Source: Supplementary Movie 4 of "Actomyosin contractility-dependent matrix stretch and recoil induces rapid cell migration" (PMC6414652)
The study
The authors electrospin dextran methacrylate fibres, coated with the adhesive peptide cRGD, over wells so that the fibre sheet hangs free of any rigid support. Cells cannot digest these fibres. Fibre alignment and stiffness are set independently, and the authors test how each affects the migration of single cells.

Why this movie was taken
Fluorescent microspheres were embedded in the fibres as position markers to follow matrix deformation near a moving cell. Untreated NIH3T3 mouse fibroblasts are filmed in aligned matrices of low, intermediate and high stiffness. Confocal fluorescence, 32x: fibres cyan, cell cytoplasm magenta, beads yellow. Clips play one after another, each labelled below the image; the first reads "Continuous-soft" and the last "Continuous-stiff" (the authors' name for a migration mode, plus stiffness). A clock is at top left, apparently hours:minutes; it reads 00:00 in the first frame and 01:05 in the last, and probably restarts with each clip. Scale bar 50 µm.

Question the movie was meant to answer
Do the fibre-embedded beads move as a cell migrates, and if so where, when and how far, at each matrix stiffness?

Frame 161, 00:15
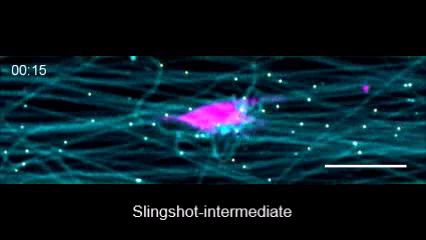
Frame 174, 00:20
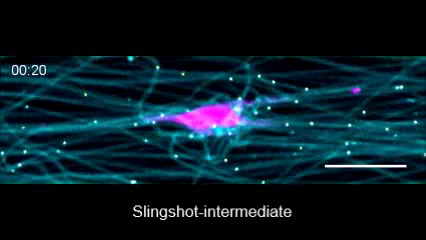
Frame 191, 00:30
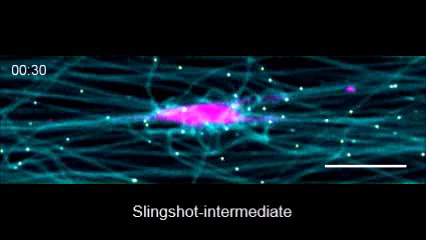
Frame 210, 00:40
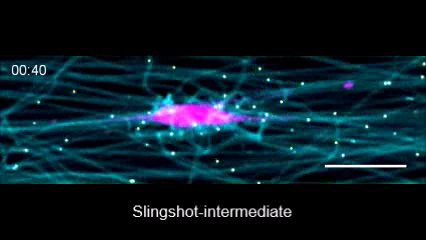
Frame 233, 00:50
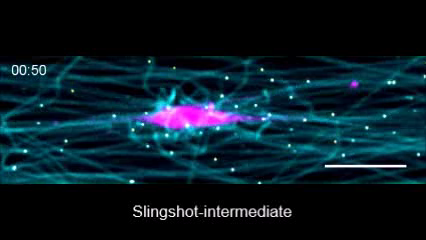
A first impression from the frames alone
Packed fibre at the prong foothold survives the launch. Two beads about 15 µm apart along the fibre axis at 00:15 close steadily to roughly 1-3 µm by 01:00. At 01:05 they still appear as a near-touching doublet at the front of the body, although both have sprung forward about 33 µm. The long-range displacement therefore recoils while this local convergence does not. The cell may carry a compact patch that it has built and is still gripping, like the packed zone in the soft clip. Alternatively, two fibres have slid past each other and stuck. Either way, recovered and unrecovered deformation seem to separate by distance from the adhesion.

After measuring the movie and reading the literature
Beads bunched by a cell stay bunched after launch
In one filmed fibroblast, two fibre-embedded beads were drawn together as the cell's front arm passed them, and in the single image after the cell sprang forward they were still together at its front; whether the cell's grip or lasting packing of the fibres kept them there cannot be told.

What cannot be settled comes first. Whether the packed spot would stay packed without the cell is untested: one bead pair, one launch, one image after it, with the cell still in contact and no adhesion label.

The bead event itself is there. Two beads on the axis of the lower prong lie 13 µm apart, are drawn out to 16 µm by 00:15 and close to 3 µm by 01:00, mostly between 00:20 and 00:35, as the prong tip passes them. After launch a single elongated spot lies 33 µm further on at the front of the body. I take it as the same pair because every neighbouring bead can be matched, though the two are no longer resolved and were linked by hand. None of 7 other axial pairs in the clip, of 68 in the stiff clip or of 9 in the soft clip behaves so, but the soft pairs lie away from any foothold.

A wider rule does not hold. The next interval on the prong, B-C, stretches and then shortens, but by 01:00 is only 7% under its start and began before the tip arrived; a pair beside the upper prong shortened and reopened before launch. One clear collapse in two intervals is no sequence.

The reader's contrast between a recoiling far field and a lasting local packing fails in these beads. Beads at and ahead of the foothold remain 6 to 20 µm nearer the cell than at the start, and the least recovered lies some 15 µm ahead of the pair. The rear let go and the front still pulls. That makes live grip a natural reason for the persistence, yet not a sufficient one: in Movie 5 fibre clumps at the former rear and body flank stay dense, with no cell signal on them, in both images after launch, one having loosened by about a fifth; Movie 2 has a third such site. Lasting packing is thus real in these matrices, but seen only at abandoned sites, not at a front foothold. I hold grip at about 50% and lasting packing at about 35%.

In print, the review file already states condensation before and behind the cell and an incomplete return; Fig. 4a maps this clip and the plotted pairs concern stretch; Supplementary Fig. 5a shows the left-behind clumps without remark. The same laboratory reported largely permanent DexMA recruitment after lysis. What is left as new is one pair's shortening, measured and carried through one launch.

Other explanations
1. Lasting (plastic or stuck) packing keeps the pair closed. For: Movie 5 clumps (2 sites) and Movie 2 clump (1 site) outlast the cell; same laboratory's DexMA recovers little after lysis; authors note incomplete return. Against: rear clump in Movie 5 loosened by about a fifth at launch; never tested at a front foothold. About 35%.
2. A and B sit on two fibres that slid past each other, or overlap in projection. For: about 3 µm sideways offset, no fibre traceable between them. Against: they moved as one from 00:35 on, through launch. About 40%; compatible with either cause above.
3. The 01:05 blob is a single bead or another pair. For: not resolved. Against: complete neighbour matching. About 8%.
4. Drift, splice or codec artefact: about 2%, excluded by static beads and other pairs.
5. Reader's claim that recovered and unrecovered deformation separate by distance from the adhesion. Not supported in 10 beads: recovery A 100%, B 73%, C 58%, D 72%, I 77%, three off-axis beads 74, 106 and 81%, G and F over 200%. The least recovered bead is C, about 15 µm ahead of the doublet.

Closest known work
Nearest: PMC6327038 (opened), same laboratory's DexMA-RGD fibres with embedded microspheres: cell-driven fibre recruitment is largely permanent after lysis. Differs: endothelial networks, non-aligned fibres, 24 h, no launch. Left as new: one bead pair's shortening followed in time and carried through one launch.
PMC6414652 (source, opened): same clip; incomplete return stated in the review file.
PMC6472805 (opened): collagen/fibrin accumulates at cells, partly irreversible after decellularisation; no recoil.
PMC5635002 (opened): collagen bundles persist after traction release; fibre sliding and merging model.
PMC11244807 and PMC2764386 (abstracts only): compressive instability gives densification; fibroblast protrusions drive matrix contraction.

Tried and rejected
Two-spot fit at 01:05: equivocal. First automatic linking lost over half the tracks; the second kept 22 from 00:00 but not A or B. First stiff control was spoiled by the clock text; masked and repeated. Lowest prong-tip threshold was at background. A stretch-then-collapse rule for every interval: dropped, since only 1 of 2 intervals clearly collapses and G-F reopened. 'Live grip explains it' at 70%: lowered after Movie 5. First Movie 5 peak list caught the drawn yellow track; masked in a check. Searches for an anterior-prestrain paper and the original fibre-recruitment paper did not return them.

